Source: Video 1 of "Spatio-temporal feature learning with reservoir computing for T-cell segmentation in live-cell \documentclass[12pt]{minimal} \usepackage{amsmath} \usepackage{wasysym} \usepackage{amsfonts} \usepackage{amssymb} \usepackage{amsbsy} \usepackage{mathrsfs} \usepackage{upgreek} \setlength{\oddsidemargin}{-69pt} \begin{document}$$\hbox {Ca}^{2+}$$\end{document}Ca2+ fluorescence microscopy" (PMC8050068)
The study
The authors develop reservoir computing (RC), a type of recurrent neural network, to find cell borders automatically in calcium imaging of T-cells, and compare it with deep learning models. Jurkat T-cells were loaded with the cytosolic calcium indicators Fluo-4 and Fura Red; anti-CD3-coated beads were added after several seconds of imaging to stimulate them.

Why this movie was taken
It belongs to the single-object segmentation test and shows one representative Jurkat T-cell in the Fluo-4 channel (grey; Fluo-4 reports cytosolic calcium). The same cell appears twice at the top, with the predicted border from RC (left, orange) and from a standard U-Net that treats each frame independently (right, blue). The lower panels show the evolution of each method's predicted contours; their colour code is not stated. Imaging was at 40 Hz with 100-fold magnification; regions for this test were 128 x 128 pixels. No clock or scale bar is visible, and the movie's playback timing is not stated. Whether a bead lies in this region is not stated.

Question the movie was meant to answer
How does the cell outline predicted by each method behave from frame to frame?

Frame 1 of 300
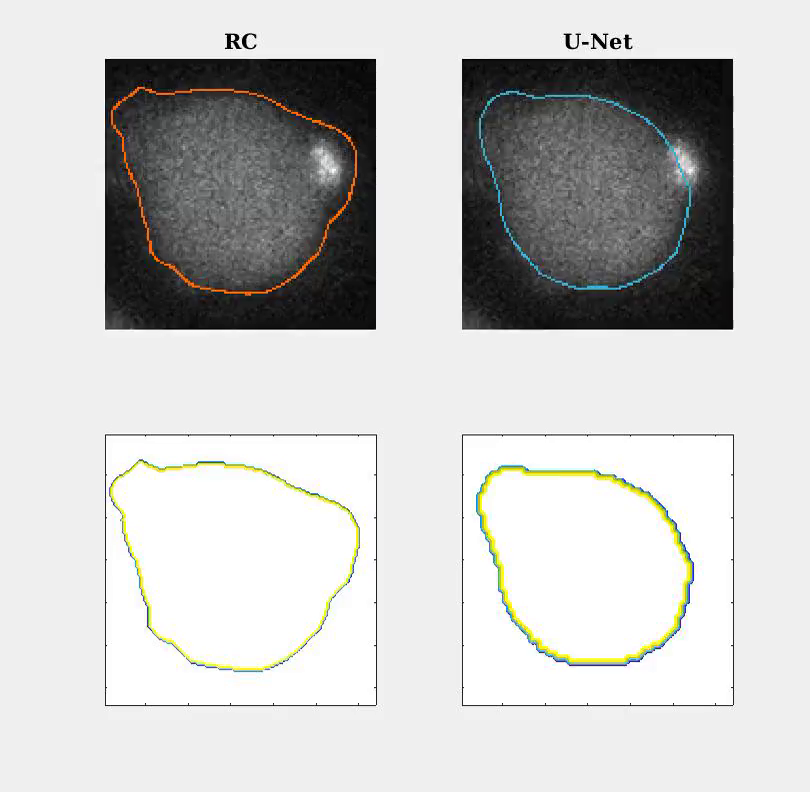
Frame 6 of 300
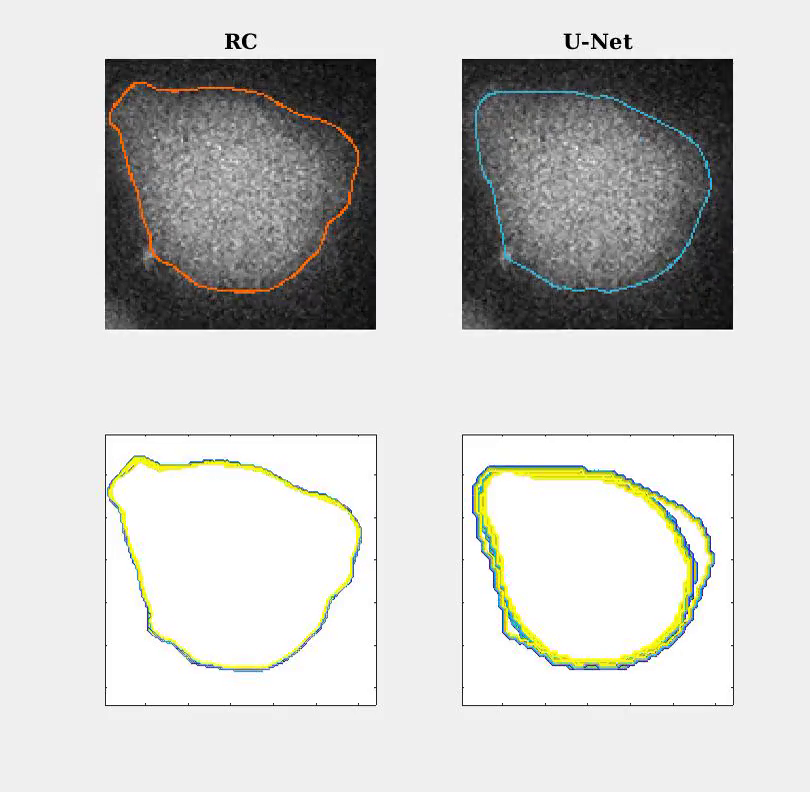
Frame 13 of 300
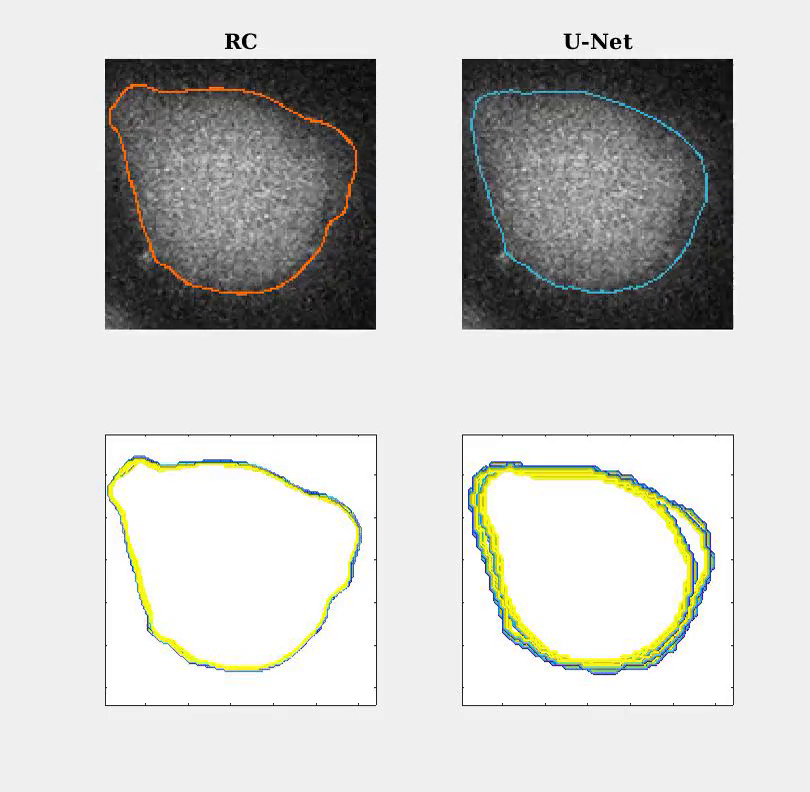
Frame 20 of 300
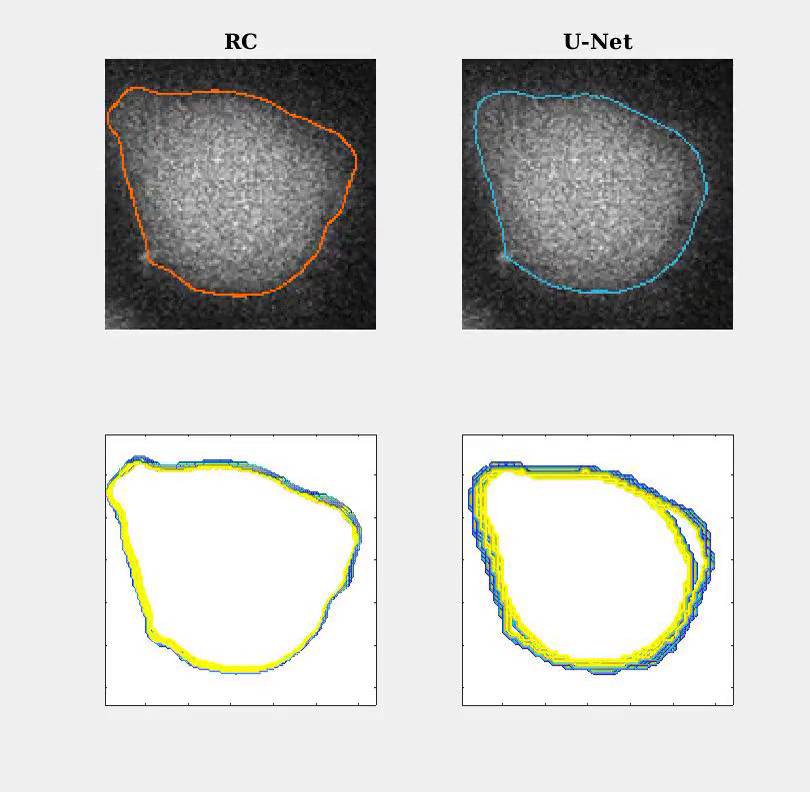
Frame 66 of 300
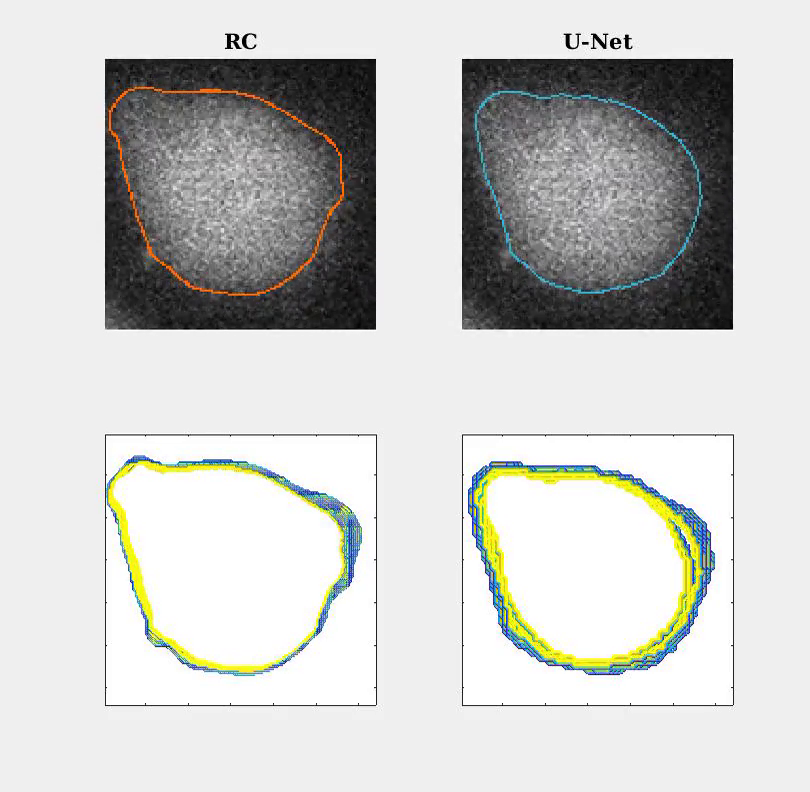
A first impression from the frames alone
The cell's time course is shuffled by file name, and a specific naming rule reproduces every break. Seen: the flat, lower-calcium cell state occupies frames 1-5, then single frames every 11 from 12 to 276, then 281-300; the kymograph shows these as evenly spaced bright lines and a final block. Inference: take every twentieth image of about 6,000, pad names to at least three digits, start roughly between image 11 and 19, and sort as text. This gives 5 early images, 6 later ones, an early image at 12, then 25 early images spaced by 10 later ones, 4 later images at 277-280, and 20 early images at the end. That is exactly the observed layout. The calcium rise (about 183-204) would then begin near 106 s, and the apparent return to low calcium at 281 would not be recovery. Read as shown, the movie would suggest oscillations and clearance that the cell probably never had.

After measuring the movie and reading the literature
Movie frames were sorted by name, not time
The cell in this video seems to flip between two states and then recover, but the frames appear to have been sorted as text by image number; put back in number order they show one slow change followed by one calcium rise that does not reverse within the recording.

Untested first: no file names, raw intensities or timestamps were available, so the cause is inferred from the pixels of one movie of one cell.

A T-cell here seems to flick back to an earlier state every eleventh frame, develop a calcium rise, then return to its early appearance for the last twenty frames. Neither the flicker nor the return is likely to be biology.

The frames are in text order. Name every tenth image of about 6,000 with at least three digits, sort as text, show every second one: early and later images then fall as listed in 300 of 300 frames. Measured independently, 25 of 25 single frames have a brighter right flank than all later-state neighbours (controls 2 of 24), and 20 of 20 end frames resemble the predicted early neighbours rather than the frames shown just before them. Sampling every twentieth image also fits the movie, but Fig. 6C outliers recur about every 2.76 s, near the 2.75 s of ten-image sampling rather than 5.5 s.

Re-sorted, seven of seven image features become smoother, though one barely. At the critical join, frame 300 to frame 6, averaged images differ about as little as adjacent windows; the displayed join 280 to 281 differs about fourfold. The predicted chain order has the shortest joins. The other movie, with a printed clock, has no misplaced frames.

If the inferred numbering is right, the rise is half complete near 110 s, not 96.5 s, and does not reverse before 150 s. One correction: the first 15 misplaced frames do not differ from neighbours in noise, so they are 'earlier', not clearly 'lower calcium'.

Some results went against this reading. U-Net area jumps at the true join (0.460 to 0.529) although the displayed images match; mean RC step rises slightly on re-sorting; corner and tail brightness mismatch by about one to one and a half frame SD; frame 1 is an outlier. A raw-intensity step hidden by display scaling could explain the U-Net jump, but this is untested.

Fig. 6 and S5 contain the same outliers, which the text reads as abrupt U-Net changes. The RC contour barely responds to misplaced images and jumps where the images match, so it was probably run on the mis-sorted stack. The U-Net remains noisier after re-sorting, so the comparison for this cell is weakened, not overturned. Other cells and the accuracy tables are untested. Searches found no report of the problem. It is a data-handling artefact of modest consequence.

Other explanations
1. Real oscillation or clearance (<1%): 25 of 25 singles would have to revisit a slowly drifting early state every 11th frame, and frame 300 would have to match frame 6.
2. Periodic lamp, focus or acquisition glitch (<1%): gives a period, but not the blocks 1-5 and 281-300 or the matching joins.
3. Video encoding fault only (about 2%): the same outliers are in plotted data, Fig. 6 and S5, and RC contours are smooth along displayed order but not at the true join (Dice 0.988 for 280 v 281, 0.911 for 300 v 6).
4. Another non-chronological order, including deliberate shuffling (about 2%): the passages read describe no shuffling, and the chain order found is the text-sort one.
5. Text sort with direct 20-step sampling, the first reader's rule (about 15%, within the 95%): fits the movie for starts 12 or 13, but not the Fig. 6C spacing.

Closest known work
Nearest: PMC8050068 (opened), the source. Same: it plots the out-of-order outliers for this cell. Different: it attributes them to frame-by-frame U-Net segmentation. Left as new: that the frames are out of order, the naming rule, and the corrected time of the rise. PMC10809147 (opened, word search only): DARTS pipeline citing the source; the words searched found only that citation. PMC8583969 (opened, passages only): image restoration from the same GitHub group; nothing on frame order in those passages. Text sorting of unpadded numbers is a well-known programming trap (established knowledge); five searches found no report or correction for this paper.

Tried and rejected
Deciding by eye whether Fig. 5 times are true or sorted: unresolved. First U-Net masks failed (areas near 0.03) and were replaced; a check U-Net numbers are not used. Blind ordering of early frames (rho 0.81) does not test the rule, since early frames keep the same relative order either way. Absolute Fluo-4 level is not recoverable from apparently per-frame scaled display; the rise is judged from noise, background ratio and shape. First array attempt ran out of memory.

